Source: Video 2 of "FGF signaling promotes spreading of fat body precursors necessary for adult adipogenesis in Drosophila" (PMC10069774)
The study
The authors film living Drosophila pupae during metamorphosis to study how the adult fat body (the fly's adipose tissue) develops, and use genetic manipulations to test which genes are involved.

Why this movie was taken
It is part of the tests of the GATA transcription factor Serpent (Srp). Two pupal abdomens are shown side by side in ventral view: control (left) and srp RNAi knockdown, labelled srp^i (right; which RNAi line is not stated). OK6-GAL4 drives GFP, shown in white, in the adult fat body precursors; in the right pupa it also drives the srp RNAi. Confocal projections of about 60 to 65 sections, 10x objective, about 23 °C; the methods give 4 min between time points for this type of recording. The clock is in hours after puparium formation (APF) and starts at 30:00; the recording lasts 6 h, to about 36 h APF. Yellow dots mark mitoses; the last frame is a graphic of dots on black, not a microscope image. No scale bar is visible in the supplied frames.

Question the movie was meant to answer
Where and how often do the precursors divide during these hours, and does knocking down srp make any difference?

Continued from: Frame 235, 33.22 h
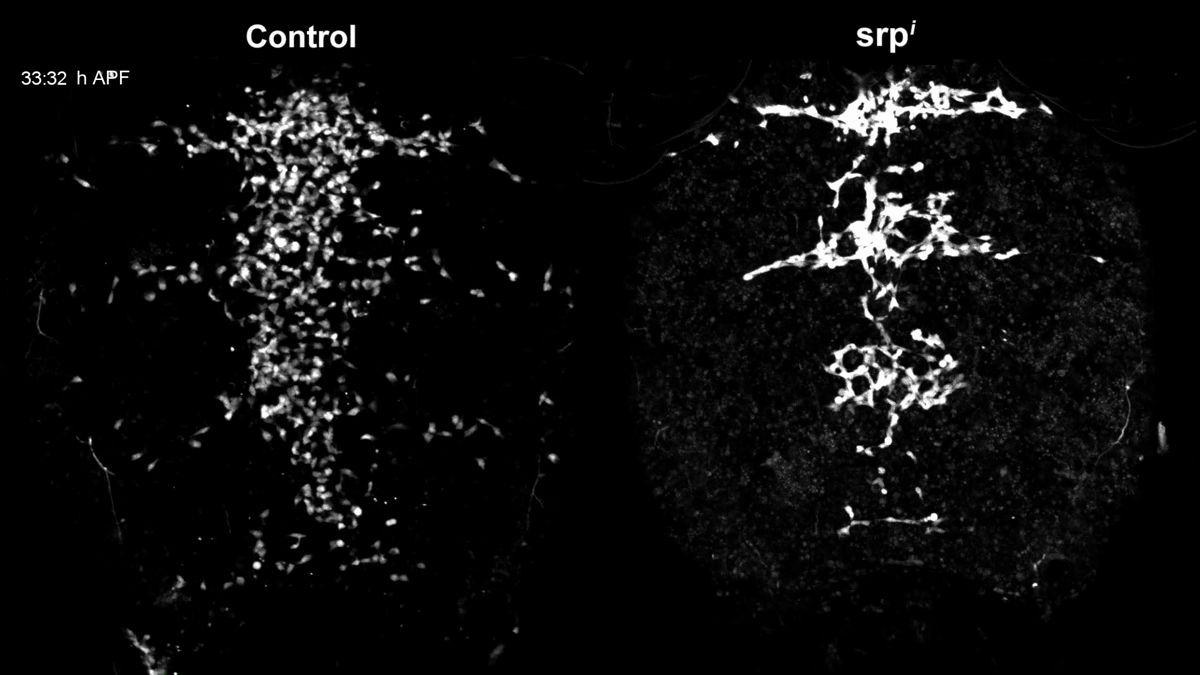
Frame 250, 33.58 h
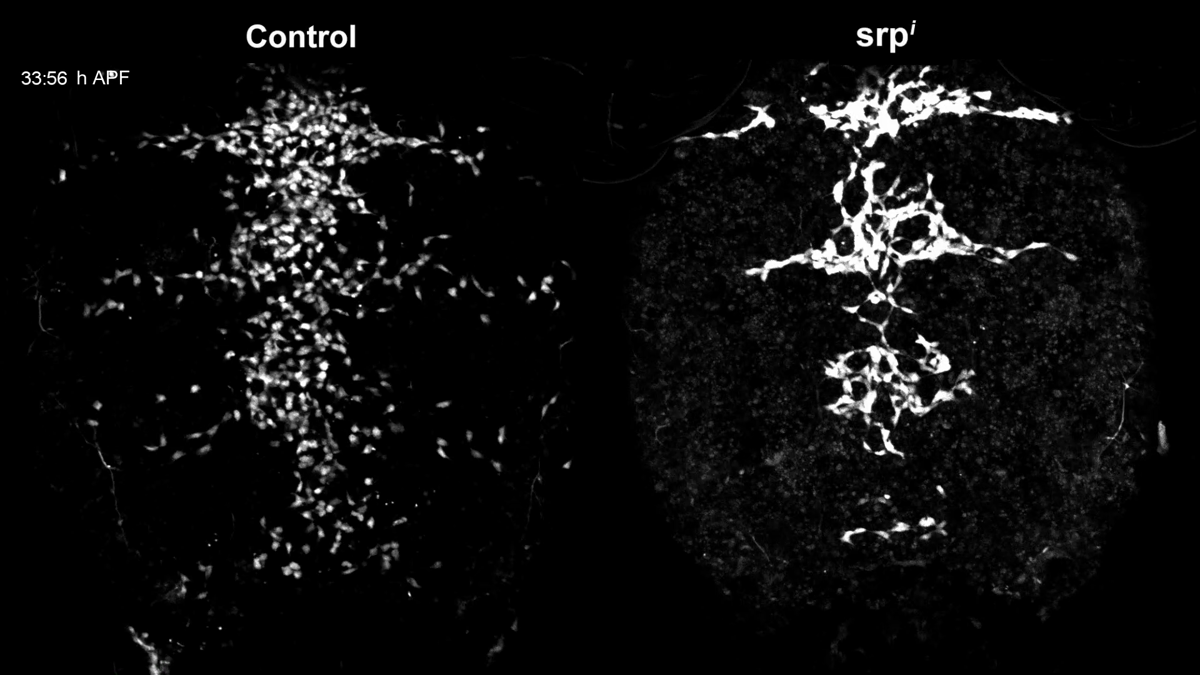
Control precursors now begin a net spread outward. Over these 24 minutes cells on the flanks move away from the midline by about 1 µm per 4 minutes, for the first time in this recording. The anterior and middle files become more continuous with the midline mesh, while the mesh drifts tailward and more cells fill the area behind it, with division perhaps adding to them.

Srp-knockdown precursors advance outward mainly as small chains. On one side the anterior group's lateral cells break from it by about 33:44, join the cells already outside and move on together. The opposite arm extends slightly. At the transverse band, one arm stops lengthening; a cell on its lower edge rounds up from about 33:36 and splits into two bodies at 33:48, so cells within an arm can divide. On the other side the outermost cell is rejoined by a chain from the band by 33:56, so its separation was temporary. These cells can move outward, but probably too few follow to sustain the advance.

Along the midline, the curled cell ahead of the band merges into a loop reaching toward the anterior group, and the thin bridge behind persists. Several compact bodies replace the simple far-posterior link; division or arrival could explain them. No dot marks these events.

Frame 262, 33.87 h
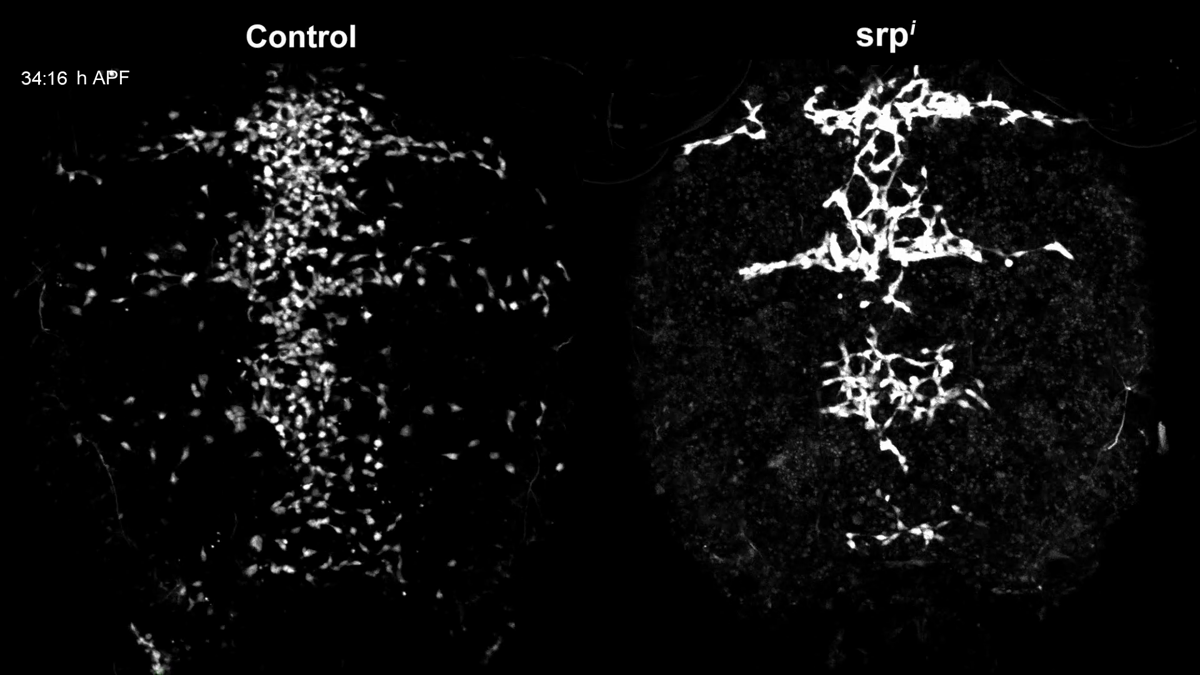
Srp-knockdown precursors swap one midline link for another over these 20 minutes. Ahead of the transverse band, a fine process reaches the anterior group by about 34:04, then further strands join and thicken into a column of loops by 34:16. Behind the band, the bridge thins and parts around 34:08, leaving a clear gap. Cells probably hold these cords under tension, so shifting a few of them can open one connection as another forms.

Small, compact round bodies now lie free behind the band and along one lateral arm. The one on the arm forms when a spindle-shaped cell draws in its ends between 34:04 and 34:16, which fits rounding for mitosis or simple retraction better than a fragment. The bodies behind the band could be rounded cells or fragments of dying cells, and death would help explain the shortage. One anterior chain lengthens, while the band's outermost cell is again tethered only by a thin process and gains no ground.

Control precursors extend the anterior files and fill the middle ones, but the rear file becomes more scattered, so lateral routes there are looser. No mitosis is marked in either pupa.

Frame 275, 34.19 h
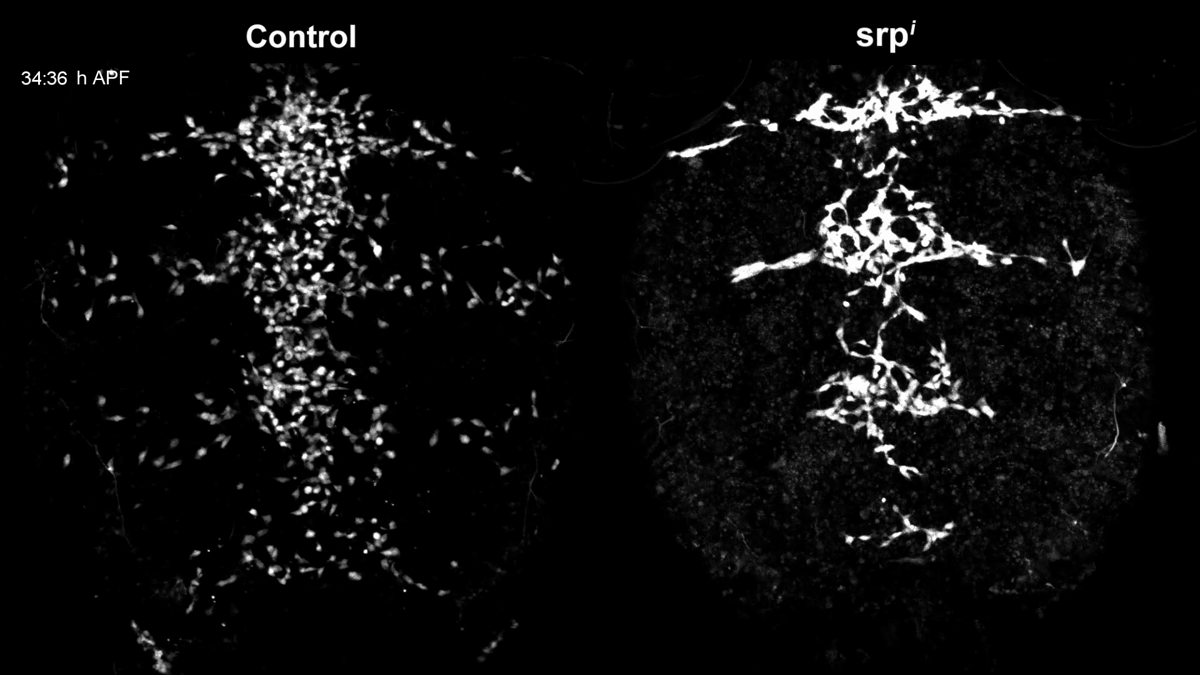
Srp-knockdown precursors reverse their midline links again. The column of loops ahead of the transverse band thins and comes apart between about 34:28 and 34:36, leaving small separate bodies as most cells draw back into a flatter anterior cluster or a denser, ring-filled band. Behind the band, cells reach tailward and posterior cells send long processes forward until a fine bridge forms by 34:36. Recoil of stretched contacts would fit the first change, and renewed protrusion the second.

Along one lateral arm, the lone body stays round until 34:24 and then pinches into two equal lobes at 34:28, so a knockdown cell completes division while out on an arm. The arm's outermost cell turns and gains little ground.

Control precursors spread as separate cells within the lateral routes, opening gaps beside the mesh, and others begin moving outward near the tail, adding a fourth route. Far out on the middle route, two bright round cells divide one after the other: the first becomes a pair at 34:32, the second at 34:36. Dispersing control cells therefore still proliferate well away from the midline pool. No dot marks these events.

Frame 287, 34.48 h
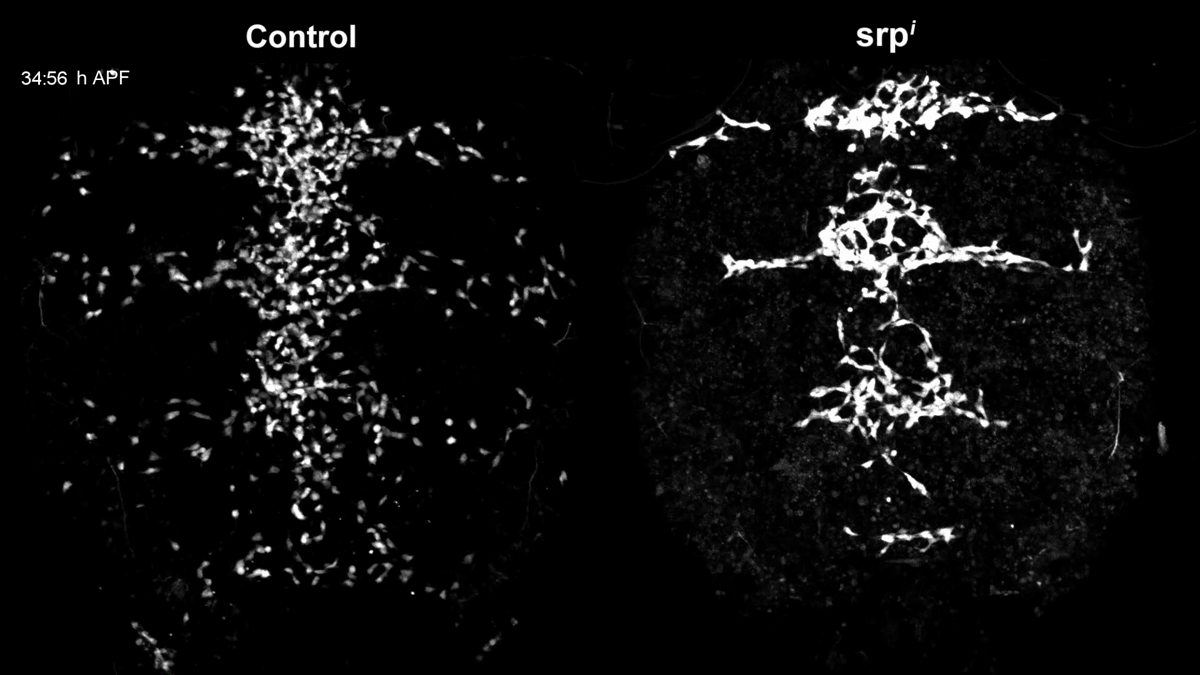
Srp-knockdown precursors strengthen some contacts while stretching others to breaking. Over these 20 minutes, a cell jutting from the bridge behind the transverse band extends tailward and meets posterior cells, closing a large ring around empty space by about 34:48 that persists. On one side the anterior chain's link to its clump thins, then parts by 34:56, probably pulled apart or retracted, while the opposite anterior tip draws back.

The band's lateral arms still gain a little ground. One tip creeps outward, and on the other side following cells stretch along the arm until they reach, or nearly reach, the outermost cell. Outward movement thus continues as thin cords that leave the surrounding flank empty.

A small round body beside the bridge stays compact without visibly splitting, so a cell fragment or retracted cell now seems likelier than mitosis.

Control precursors fill the middle lateral routes more continuously, and the tailward midline mesh thins, consistent with cells leaving it. No mitosis is marked in either pupa.

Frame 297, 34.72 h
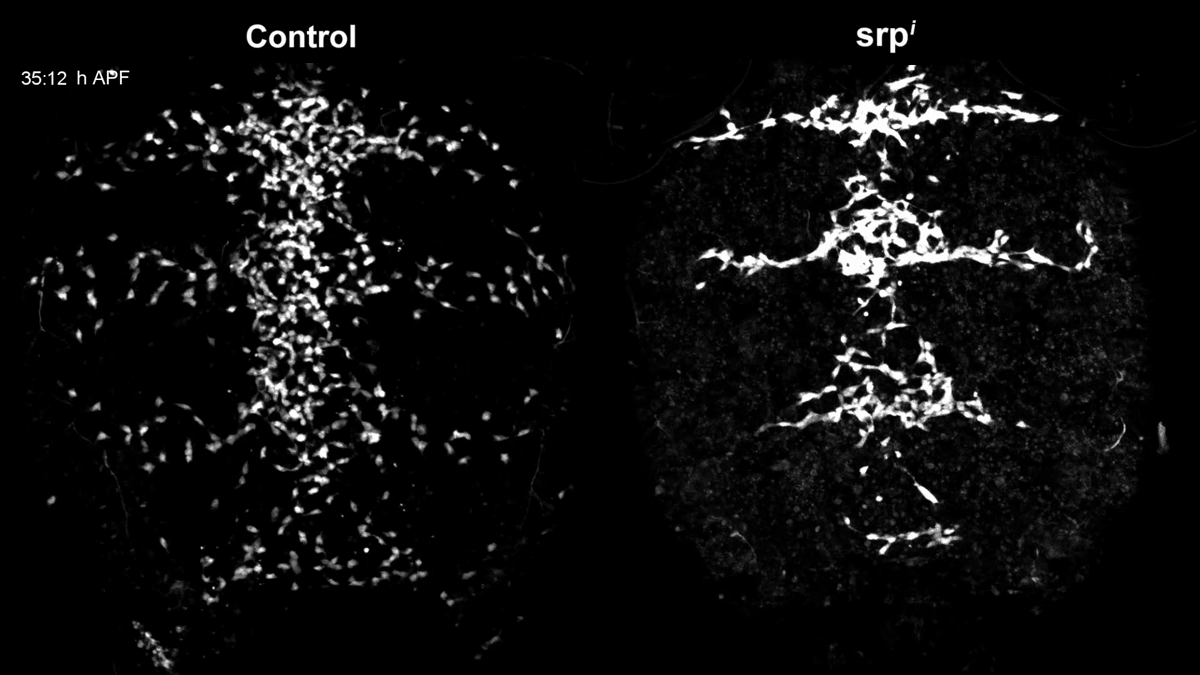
Srp-knockdown precursors now move outward from the posterior group too, at a level resembling the control's rear route. Over these 16 minutes one lateral edge lengthens into a tapered arm, and on the other side a cell separates by about 35:04 and moves farther out. The transverse band also advances on one side, where a small cell detaches from the arm's tip by 35:08. Outward guidance therefore probably survives at all three levels, and too few cells follow.

Along the midline, the large ring lasts only until about 35:00, then opens as its side parts and the cells shorten, perhaps releasing tension. One ring in the band collapses into a compact cluster. Ahead of the band, a cell comes free and by 35:12 links to the anterior group by fine processes, while the broken anterior chain is rejoined by a thin strand.

Control precursors realign into clearer rear files, so the earlier scatter there was temporary. No mitosis is marked in either pupa.

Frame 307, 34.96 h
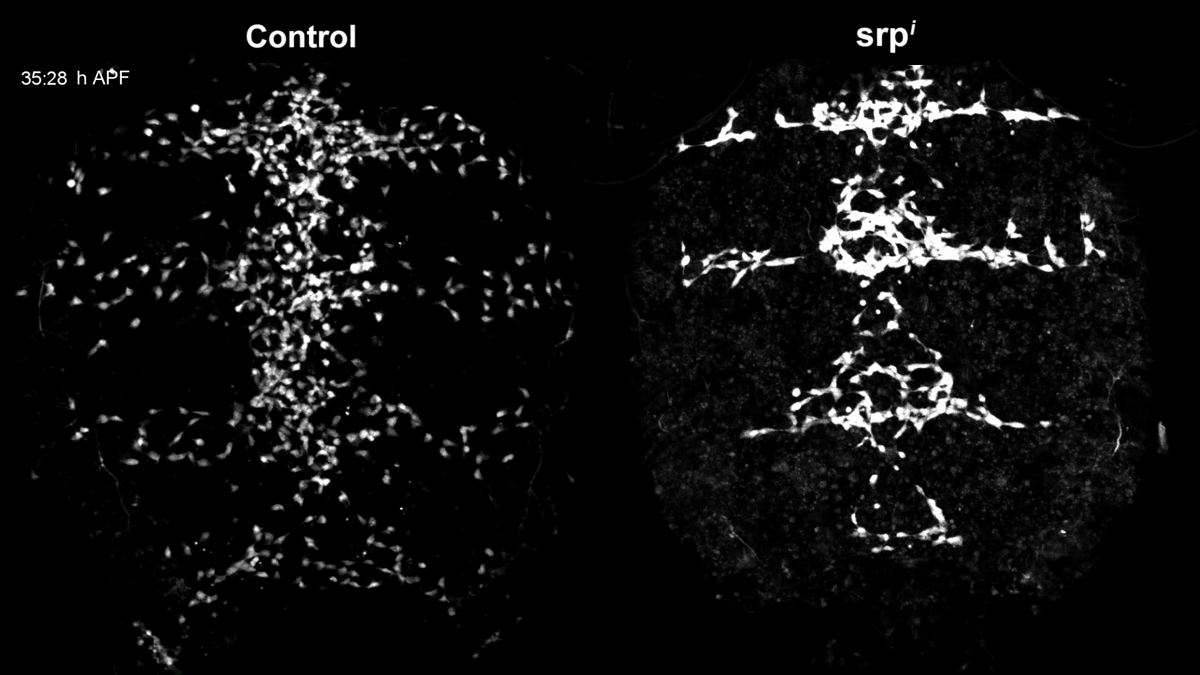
Srp-knockdown precursors keep pulling outward until their cords break, so whole chains separate from the groups that supplied them. Over these 16 minutes one anterior chain parts from its clump by 35:20 and the gap then widens. On the same side, the transverse band's arm thins at its base and parts by 35:28 while its tip creeps outward. This fits outward traction with too few followers to replace stretched contacts, though active detachment could look similar. At the posterior level, both arms lengthen, and one reaches the cell that had separated earlier, so that break was temporary.

Along the midline, the bridge comes away from the band, but its tailward end sends a fine process to the posterior group from about 35:20, closing another ring. Behind that group, a cell stretches tailward to join the last cells.

Control precursors spread farther along their lateral files as mostly separate cells. No mitosis is marked in either pupa.

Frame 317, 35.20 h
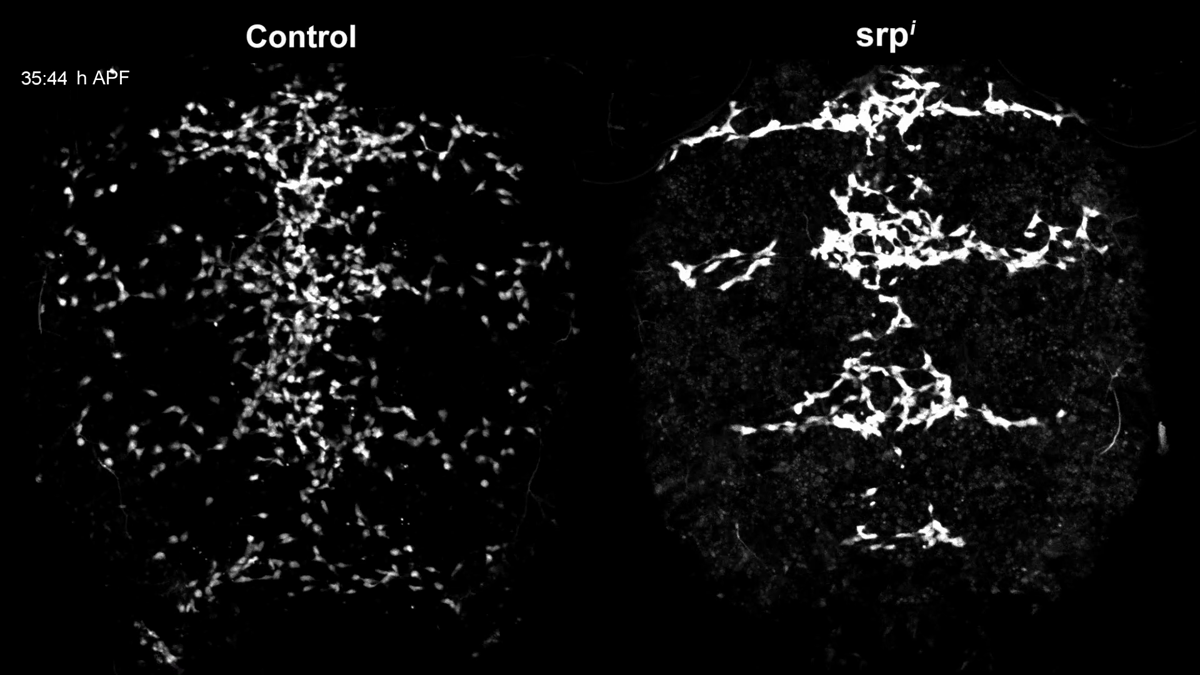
Srp-knockdown precursors restore one broken outward route but not another, so detachment is not always final. Over these 16 minutes the anterior chain and its clump reach toward each other and join by 35:36, forming a cord that holds to 35:44. The separation I described there was therefore temporary. The transverse band's detached arm instead draws in its trailing process while its tip creeps outward, widening the gap. That fits outward traction without enough followers. At the posterior level, the outermost cell on one side is briefly isolated, then regained as the arm lengthens.

Along the midline, the bridge loses its fine link to the posterior group by 35:32, and its arc pulls in toward a compact, branched shape. The far-posterior loop also draws in, perhaps releasing tension.

Two small bodies behind the anterior group, already separate at 35:28, come together by 35:40 and touch at 35:44; this is contact between two cells, with no sign of one dividing. Control precursors keep dispersing, loosening the rear files. No mitosis is marked in either pupa.

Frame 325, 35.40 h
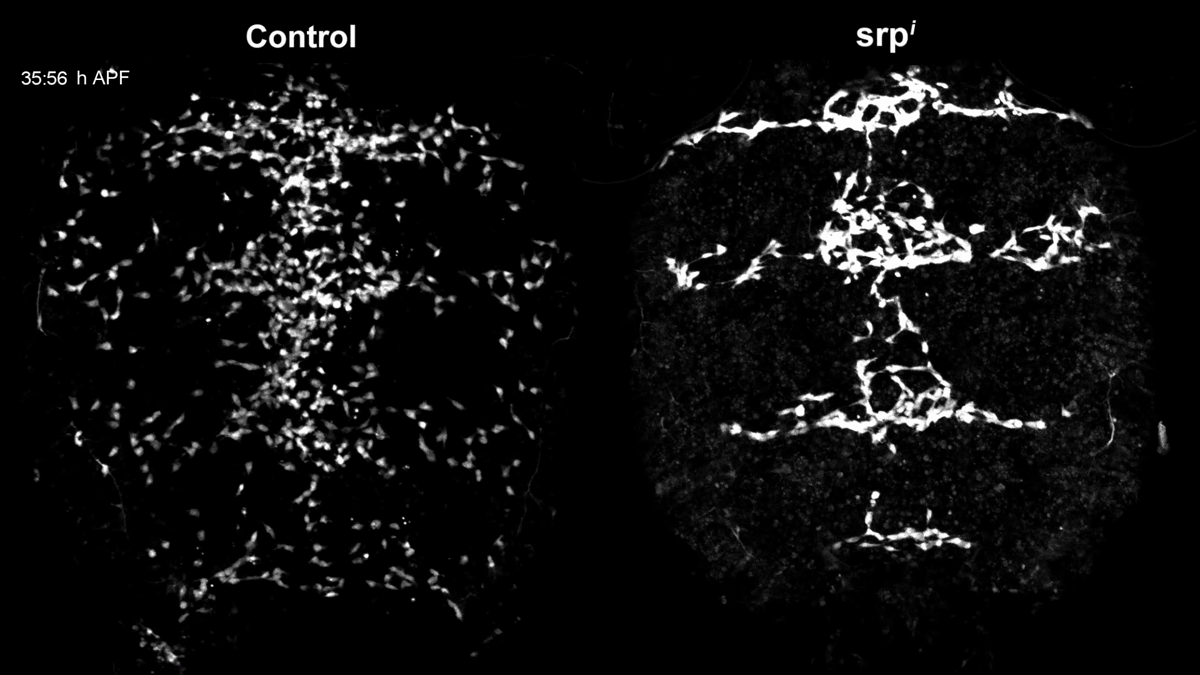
Srp-knockdown precursors lose another outward route while remaking midline contacts, so both behaviours continue to the end of these hours. Over these 12 minutes the transverse band's remaining continuous arm thins near its base and parts between 35:48 and 35:52. A compact round cell is left beside the break, more likely retracted than mitotic. On the opposite side, fine processes now nearly bridge the gap to the detached arm, whose own loop opens by 35:56, so that separation may also prove temporary.

Along the midline, the bridge regains the band by about 35:52 and reaches the posterior group by 35:56. The anterior group draws its cells into adjoining rings and sends a thin beaded process toward the band. The two small bodies that had touched behind it part again at 35:48: one is drawn toward the anterior group's process, and the other remains single and round.

Control precursors still spread as separate cells, with a fuller anterior file. No mitosis is marked in either pupa in these frames.

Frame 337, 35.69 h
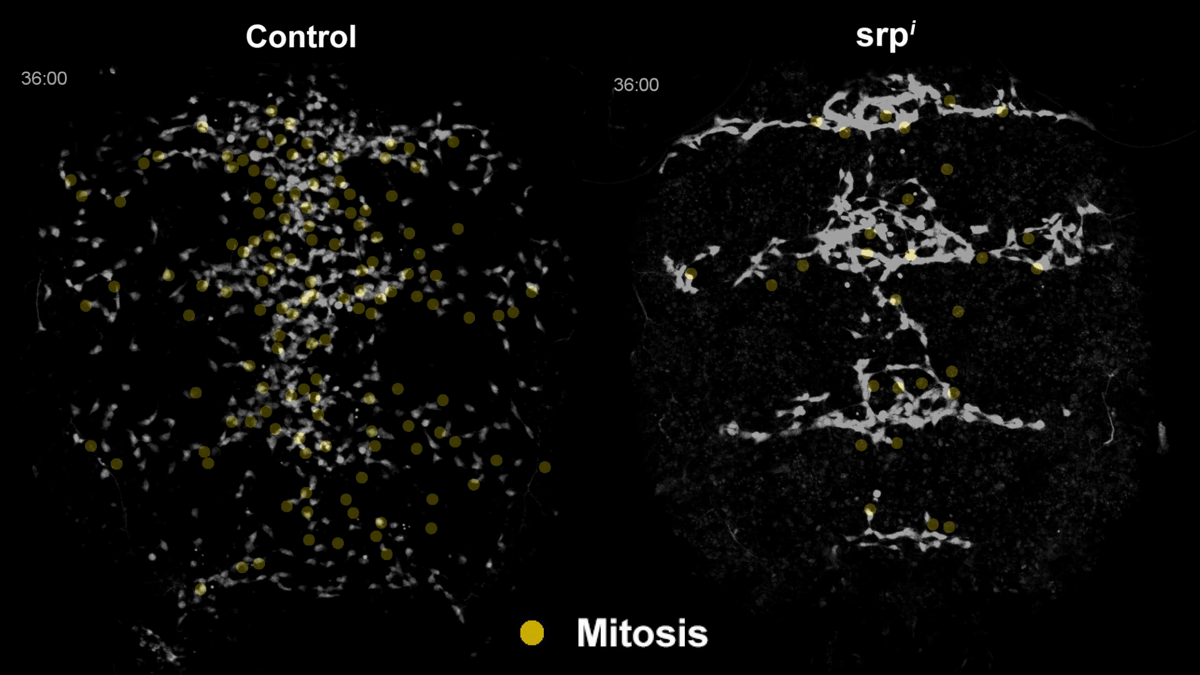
Precursors in both abdomens divided during these six hours, so Serpent knockdown has not abolished proliferation. After one last 4-minute step, in which the fine process between the anterior group and transverse band breaks into separate pieces, the clock stops at 36:00. The dots fading in appear to pool the mitoses of the whole recording, and the dimming GFP is only a display fade.

Control has well over 100 dots, concentrated along the midline mesh but also along the lateral routes and toward the tail, so dispersing cells divide too. Knockdown has roughly 30, mostly near its groups and along the band's arms. With far fewer cells to divide, this partly reflects smaller population size; whether each cell divides less often needs normalised counts.

Some dots lie close to divisions already seen in the cells: in knockdown the round cell that split behind the band at 30:08, the far-posterior one at 32:36 and the arm cell at 33:48, and in control the pair near the tail at 32:08 to 32:16. The 30:08 dot now lies over empty ground, because cells have since left that place. Other visible splits have no unambiguous dot beside them, and the dots themselves carry no times.

